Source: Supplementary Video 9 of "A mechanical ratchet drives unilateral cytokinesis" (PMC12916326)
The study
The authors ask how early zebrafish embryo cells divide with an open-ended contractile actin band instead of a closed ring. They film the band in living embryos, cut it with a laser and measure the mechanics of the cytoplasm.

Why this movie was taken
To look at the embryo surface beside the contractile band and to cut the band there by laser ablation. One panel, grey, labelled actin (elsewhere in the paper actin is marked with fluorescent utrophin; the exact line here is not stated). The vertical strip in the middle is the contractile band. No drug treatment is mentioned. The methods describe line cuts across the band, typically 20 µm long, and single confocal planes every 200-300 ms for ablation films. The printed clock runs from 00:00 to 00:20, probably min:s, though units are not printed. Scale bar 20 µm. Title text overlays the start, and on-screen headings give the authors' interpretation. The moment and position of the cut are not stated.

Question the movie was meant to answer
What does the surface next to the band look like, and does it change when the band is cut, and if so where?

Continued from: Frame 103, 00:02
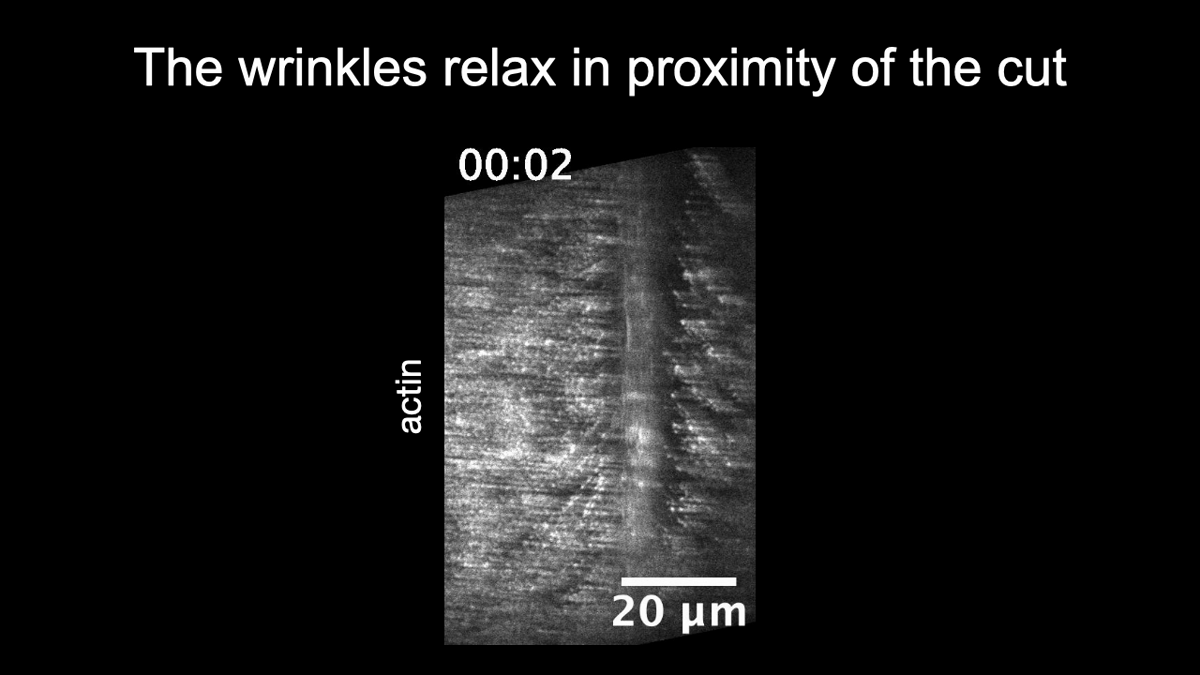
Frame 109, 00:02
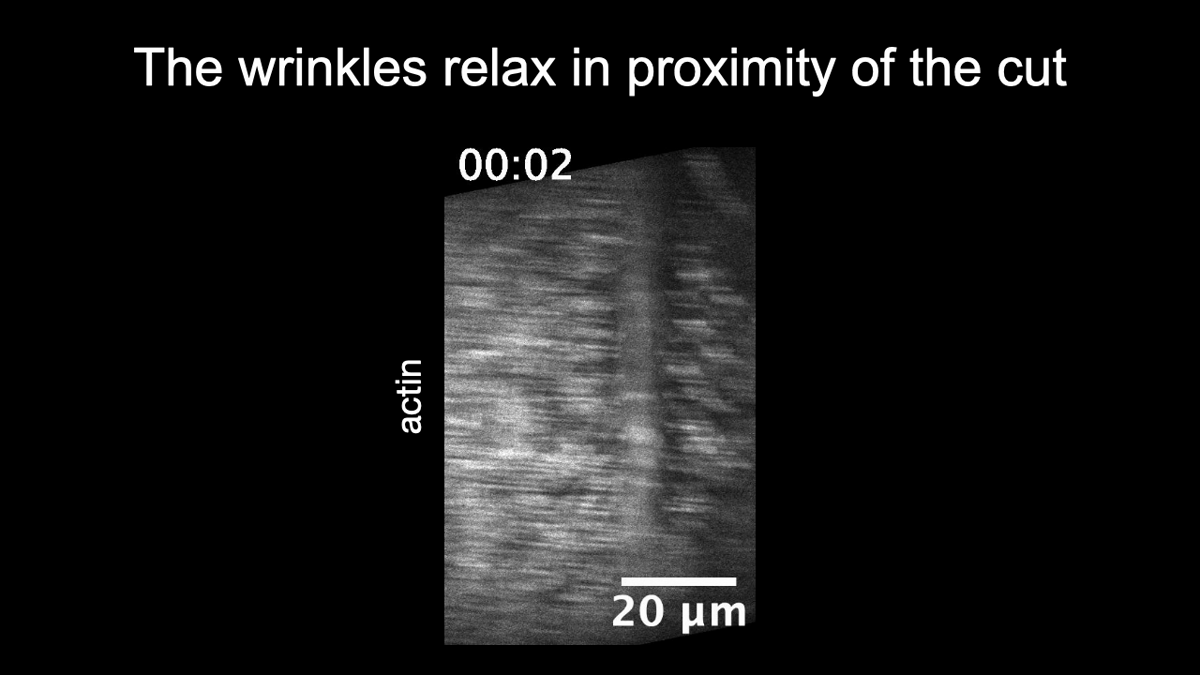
The band and cortex show no response that can be assigned to a cut yet. The lengthwise strands and individual puncta have blurred away, but the puncta are drawn into streaks of similar length, roughly 5 µm, across the whole field. A local release of tension should instead move the surface most near the wound, so this is probably a field-wide imaging shift around the time of ablation, not actin loss.

Because the blur runs across the band, positions along it can still be read. The dense actin patch, the smaller bright spot beside it and the main clusters of puncta on the narrower flank stay at the same levels, within about a micrometre. The band has therefore not visibly recoiled lengthwise, and no gap has opened. Either this stretch is still uncut or its tension has not yet visibly relaxed. The blur hides the slant of the folds, so their persistence cannot be judged.

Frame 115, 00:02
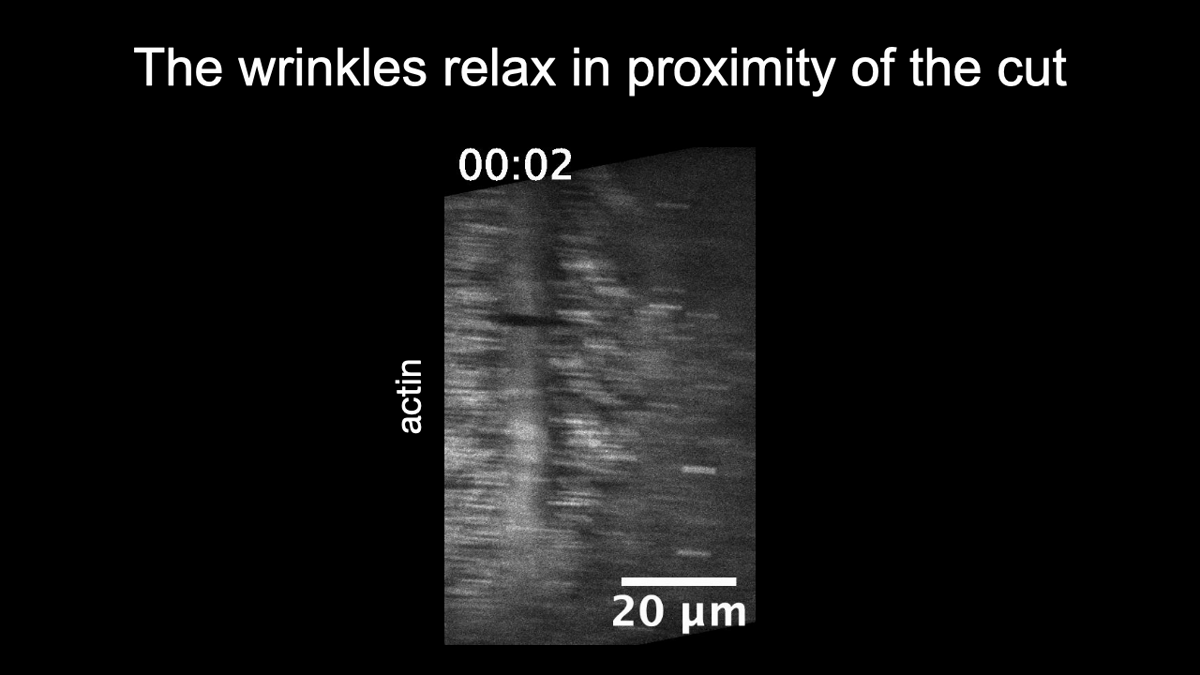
The band has now been hit: a dark slit crosses it about 20 µm from the dense actin patch, on the side away from where the band fades. The slit spans roughly 12 µm and is under 2 µm wide along the band. It could be severed filaments, bleached utrophin or both, because this early the gap is no wider than laser damage alone might make. The dense patch has not recoiled away from the slit, so release of tension is not yet evident.

The slit also runs past both band margins, so the cut may sever adjoining cortex too, and later flattening there need not come from band tension alone. The field has jumped about 20 µm sideways as a unit, which is imaging displacement. It exposes more of the narrower flank, where the clustered, obliquely stepped puncta extend about 15–17 µm before giving way to sparse, dim ones, or to surface out of focus. These clusters still persist beside the slit, so no local fold relaxation is visible through the blur.

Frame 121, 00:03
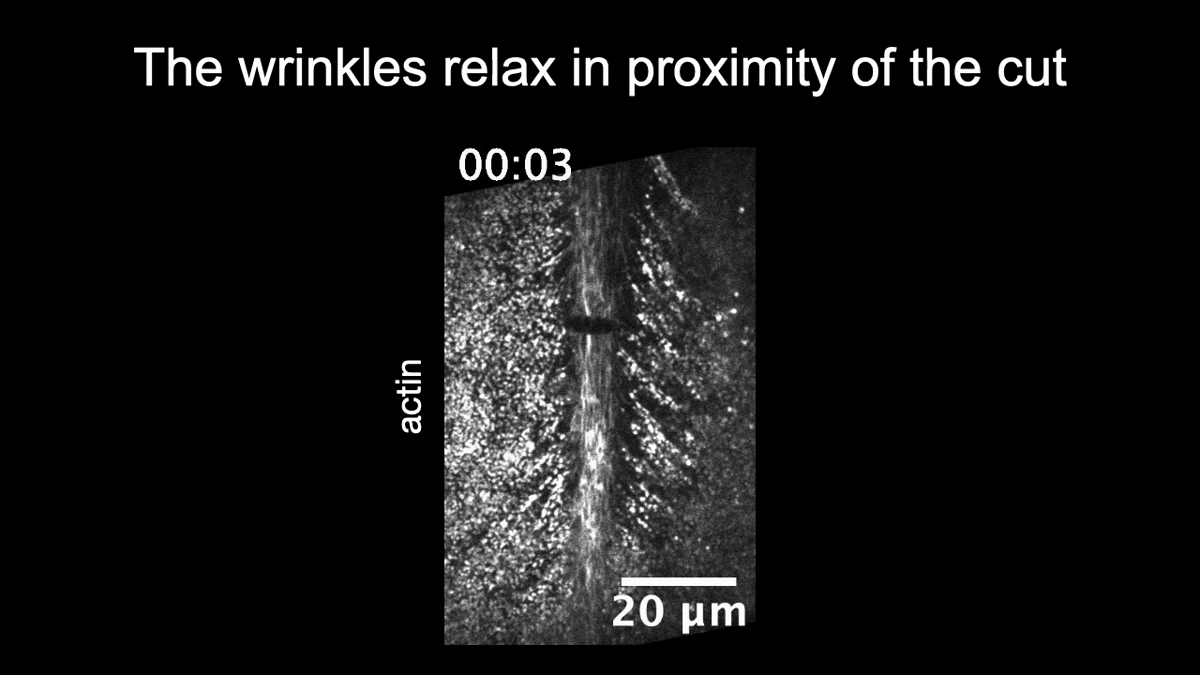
The severed band is now opening, the first sign that it was under tension. The dark slit has widened along the band's axis from about 2 µm to 3 µm in about 0.3 s, and has become lens-shaped. It gapes most across the actin strands and narrows to a thin tail in the actin-poor margin, as expected if most of the pull runs through the band. Delayed laser damage could add to the widening. The recoil already reaches far along the band: relative to the outer cortex, strands on both sides of the gap have shifted about 1 µm from their places before the cut, and so has the dense patch about 20 µm away. The band is therefore moving as a stiff cable, not only at its cut ends.

The puncta and oblique folds reappear in sharp focus, confirming that the smear was imaging, not actin loss. Rows persist on both flanks near the dense patch. Near the gap, the narrower flank's rows are only slightly less aligned than before, whereas a clear row on the wider flank, beside the band on the far side of the cut from the dense patch, has already loosened. This may be the first fold relaxation.

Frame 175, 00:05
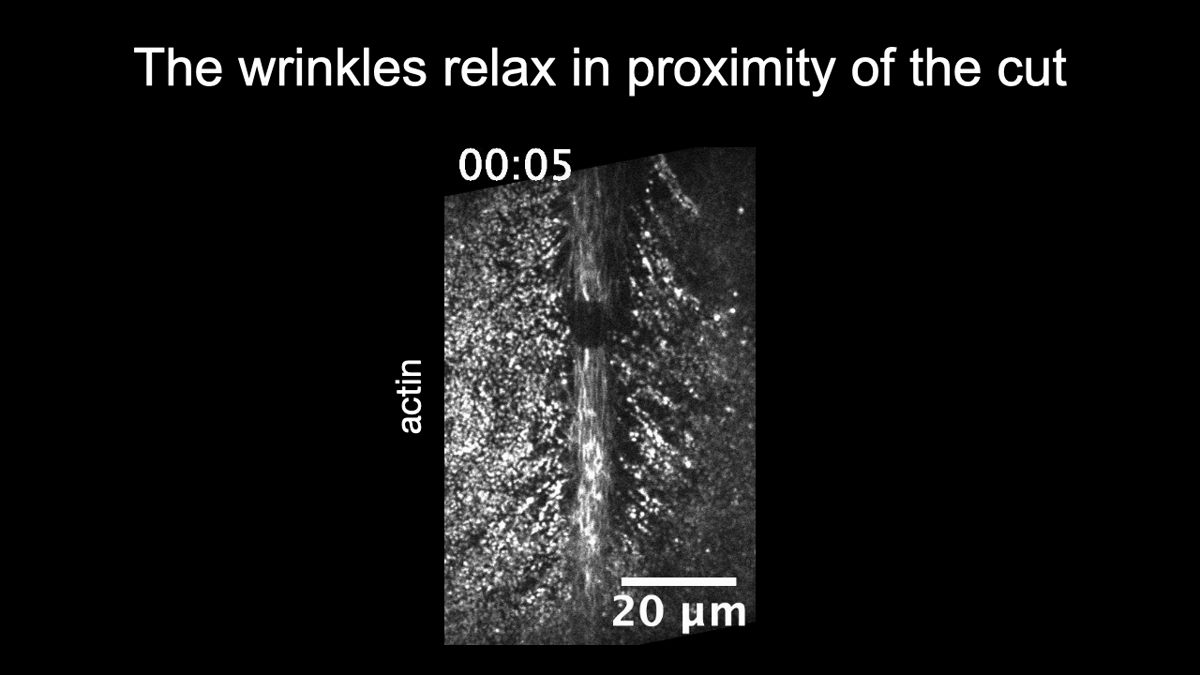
The severed band is now clearly recoiling, so it was under lengthwise tension. The gap has opened from about 3 to 8 µm in just under three seconds, both cut ends retreating at almost 1 µm/s and already slowing. This is wider than laser damage would readily explain, although the movie alone cannot separate elastic recoil from continued myosin shortening of the stumps. A bright spot about 13 µm from the cut moves as far as its stump end, about 2.4 µm; the dense patch moves 2 µm, and actin about 45 µm away still moves nearly 1 µm. Tension was thus carried along a long stretch of band and handed gradually to its surroundings. Sideways the motion fades faster: cortex beside the moving stumps follows by about 1 µm, cortex 17 µm from the midline by at most about 0.5 µm. Next to the gap the surface is also drawn toward the band.

The folds relax close to the gap. On the narrower flank, rows from the gap to about 13 µm along the near stump (the one carrying the dense patch) break up into scattered puncta; on the wider flank, rows on both sides of the cut lose alignment. Rows near the dense patch persist on both flanks. Band tension probably maintains nearby folds, though laser damage or a focus shift could contribute at the cut.

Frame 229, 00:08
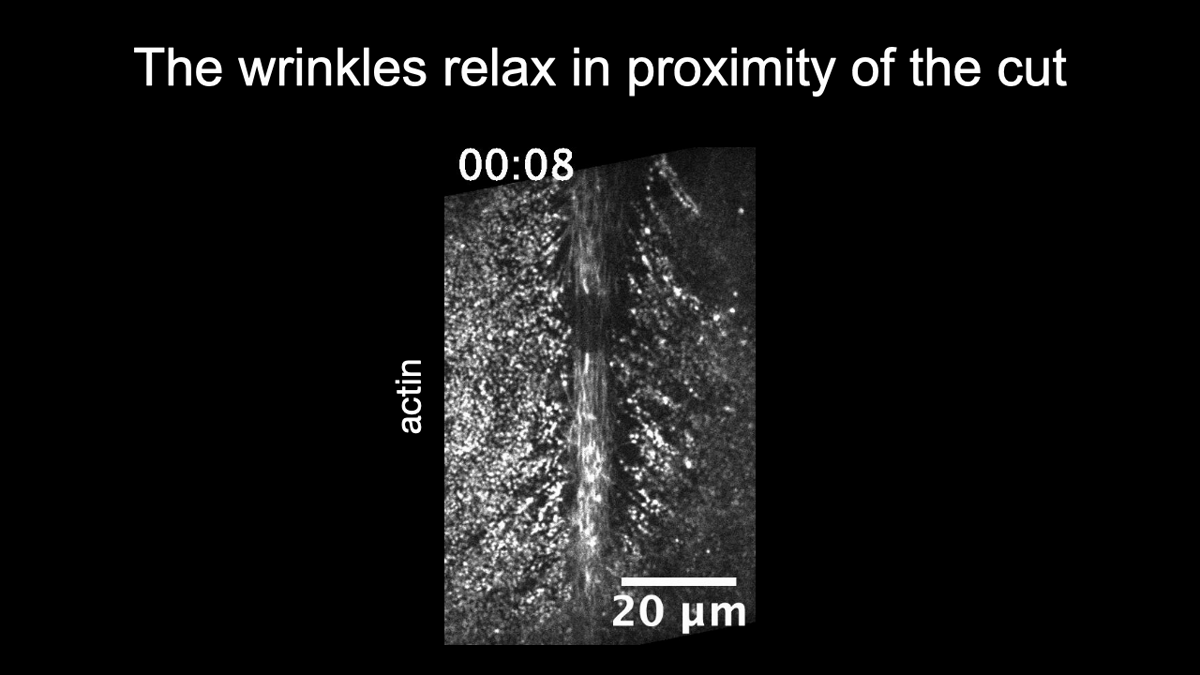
The severed band is still recoiling, but its tension is now mostly spent or balanced. The gap grew only from about 8 to roughly 10 µm over three seconds; the far cut end retreated at about 0.4 µm/s and the end carrying the dense patch at about 0.2 µm/s, compared with almost 1 µm/s before. A fast opening that then slows suggests stored tension relaxing against drag and elastic resistance from the attached cortex and cytoplasm. Steady myosin shortening alone would be less likely to slow so soon. The dense patch moved another 0.6 µm, as far as its own cut end, so that stump still shifts largely as one piece.

Faint lengthwise strands now show inside the gap. They could be early actin reassembly, thin uncut filaments, or deeper actin entering the focal plane; the signal is too weak to choose.

The cortex beside the gap on the narrower flank stays scattered and poorly aligned, and the row beside the far stump on the wider flank continues to loosen, while oblique rows persist near the dense patch on both flanks. Fold relaxation is therefore still confined near the cut, although the recoil itself reaches farther.

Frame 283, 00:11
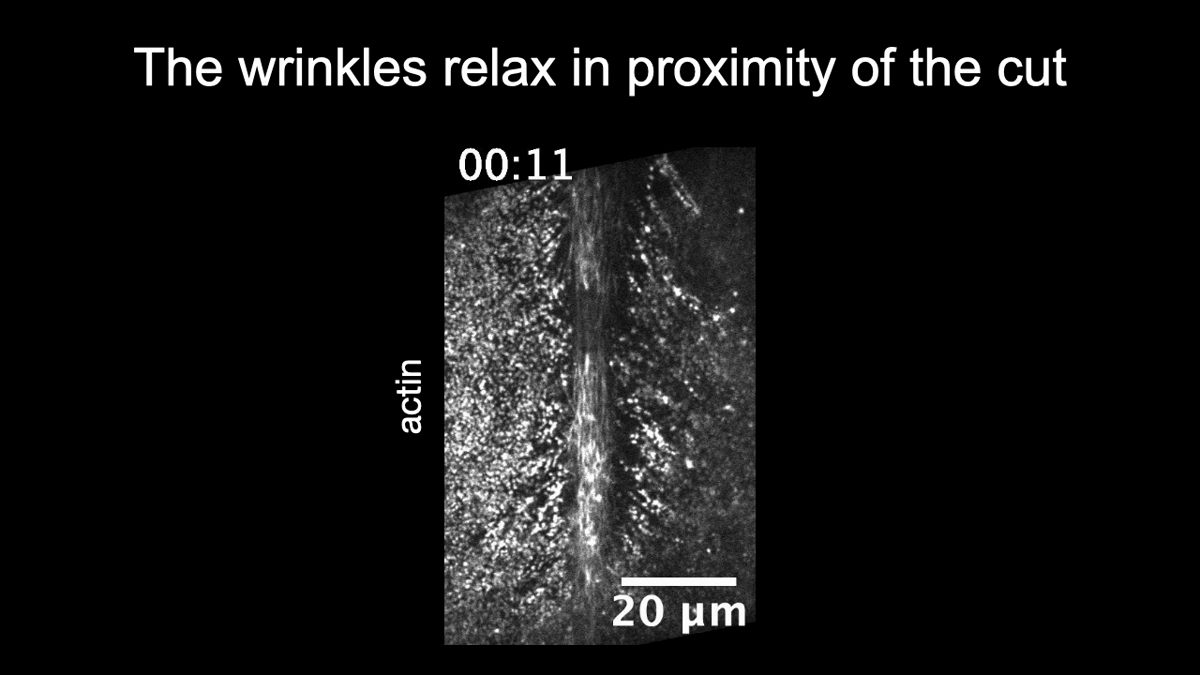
The severed band has nearly stopped recoiling, but not evenly. The gap grew only from about 10 to 11 µm in three seconds: the stump that carries the dense patch has stopped, whereas the far stump still creeps away at about 0.2 µm/s. That is the direction in which the whole band was sliding before the cut, so slow myosin-driven shortening may be continuing there, though leftover elastic recoil is also possible. The stopped stump has probably reached a balance between its remaining tension and its anchorage to cortex and cytoplasm.

The gap is meanwhile refilling with actin signal. The faint lengthwise strands are now clearer and span most of its length, while the stump ends do not move back together. This favours actin assembling or becoming labelled in place over the stumps closing the gap, although utrophin rebinding to surviving filaments, or deeper actin entering focus, could look the same. Whether these strands carry tension is unknown.

Beside the gap on the narrower flank, the puncta remain scattered and look somewhat dimmer and finer, so the folds have not re-formed with the new strands. Oblique rows persist near the dense patch on both flanks, still supporting a local relaxation.

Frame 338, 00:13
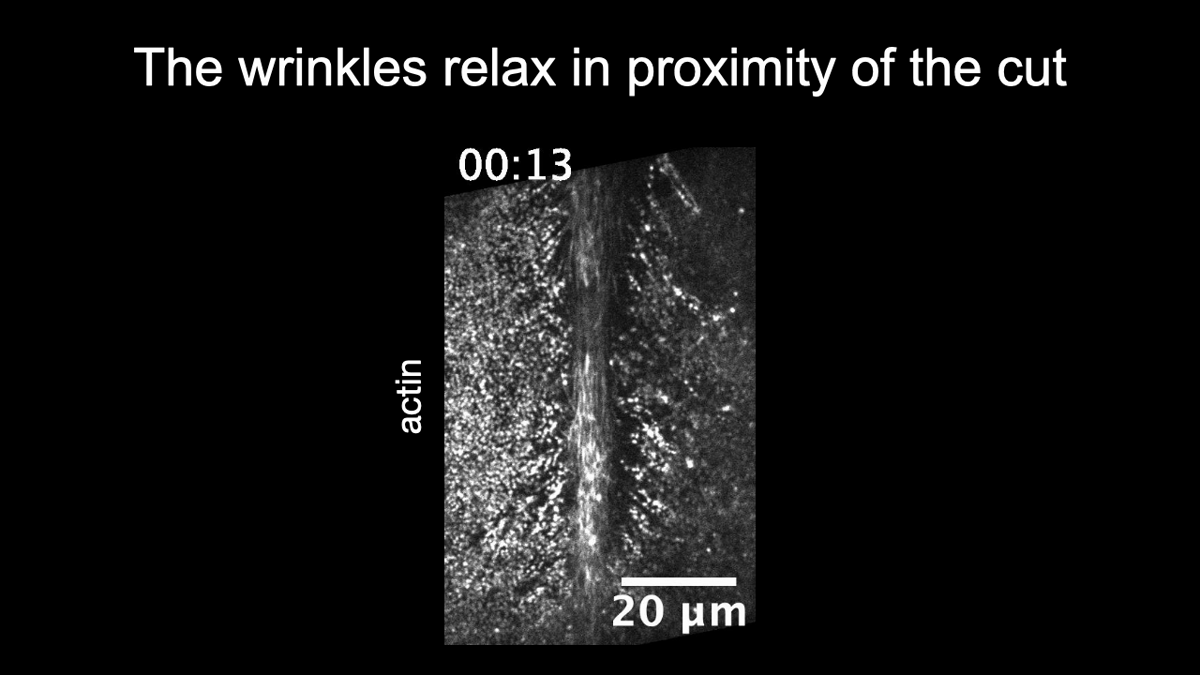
The severed band is close to a plateau while actin signal returns to the wound. Over nearly three seconds the gap widens only from about 11 to 11.5 µm: the stump that carries the dense patch holds its place, and the far stump still creeps away at just under 0.2 µm/s. The remaining tension is probably almost balanced by anchorage to cortex and cytoplasm. Inside the gap the signal rises by about a quarter although the dark margin beside the band stays unchanged, so a general change of focus is unlikely. It is brightest in mid-gap, the part exposed longest, not next to the stumps. That fits actin building up in place, though utrophin rebinding remains possible, and there is no sign that the strands pull the stumps together.

The cortex now brackets the relaxed zone. Beside the gap, puncta on the narrower flank stay fine and scattered, whereas oblique rows persist near the dense patch on both flanks and, on the narrower flank, beyond the gap beside the far stump, where similar rows stood before the cut. On the wider flank the row beside the far stump has loosened and turned more nearly parallel to the band. Parts of both stumps therefore probably still hold enough tension to keep their own folds.

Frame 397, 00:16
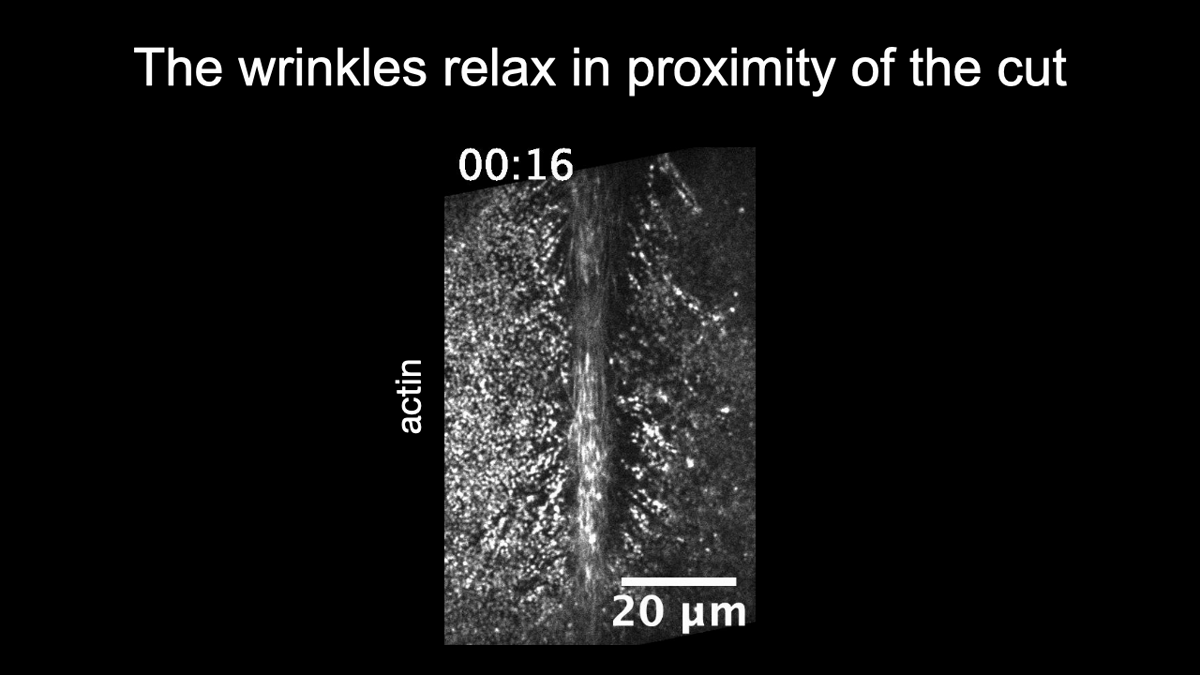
The severed band is near its mechanical plateau, and actin signal keeps returning to the wound. The gap is about 12 µm, but both stumps now creep the same way along the axis: the far stump still retreats at about 0.15 µm/s, and the near stump, with the dense patch, follows at less than 0.1 µm/s. This is the direction and roughly the speed of the band's sliding before the cut, so that slow movement has probably resumed. Inside the gap the signal rises by about another sixth, reducing its contrast with the far stump. Because the stumps do not close the gap, this fits actin filling in locally. Utrophin rebinding remains possible, and nothing shows that the strands carry load.

The cortex has not followed: beside the gap, puncta on the narrower flank remain sparse and unaligned. Oblique rows beside both stumps keep the sense of their slant, though on the wider flank those by the far stump are shorter and steeper. On the narrower flank the fold loss extends farther along the near stump than along the far one. The near stump recoiled against the earlier sliding and the far stump with it, so recoil may have undone the folding shear on one side and added to it on the other.

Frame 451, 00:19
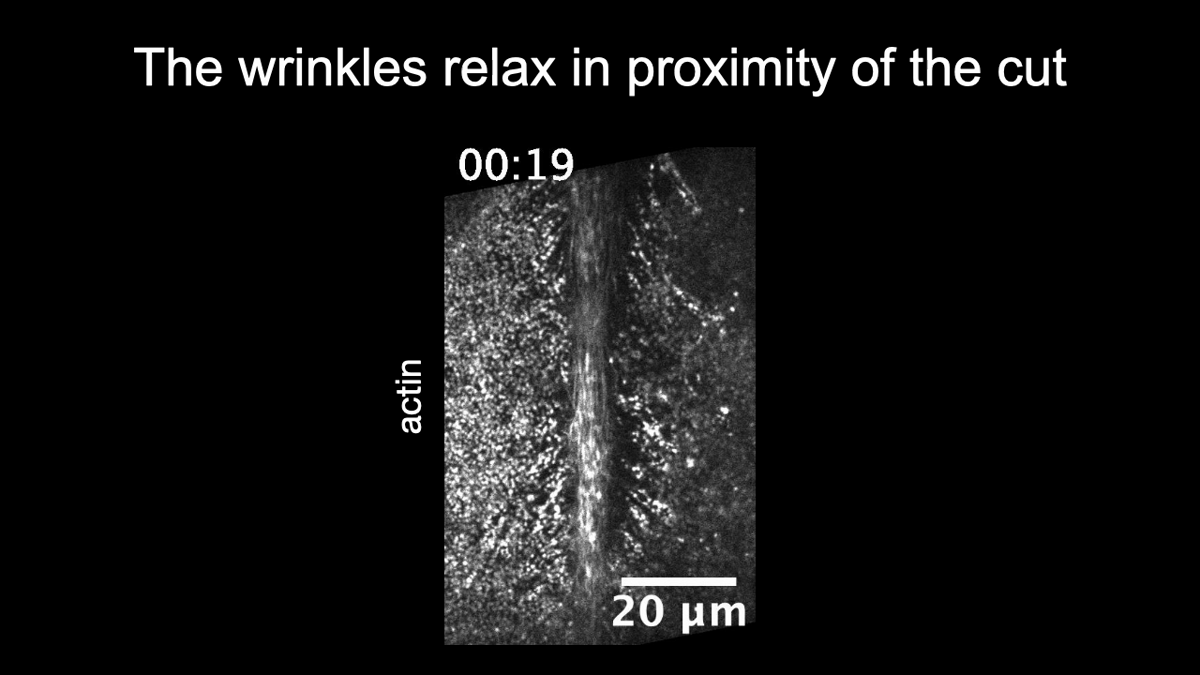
The severed band remains near its plateau: over three seconds the gap stays at about 12 µm, widening by only 0.1–0.2 µm as both stumps creep slowly the same way. Probably the stumps are still anchored by cortex and cytoplasm, so severing one stretch has not collapsed the whole band. Fine strands cross the gap and are still becoming brighter, and the gap is now at least as bright as the far stump, which has dimmed only by a few per cent. The lost contrast therefore comes mainly from the gap filling, not from bleaching or focus at the far stump. The strands show no sign of pulling the ends together.

Beside the gap on the narrower flank, the cortex stays sparse and unaligned about 17 seconds after the cut, while oblique rows persist near the dense patch on both flanks and beside the far stump on the narrower one. Local fold loss thus came within seconds, as the band recoiled, and has neither spread visibly nor reversed. This supports band tension maintaining nearby folds, although laser damage to that cortex could also prevent their return.

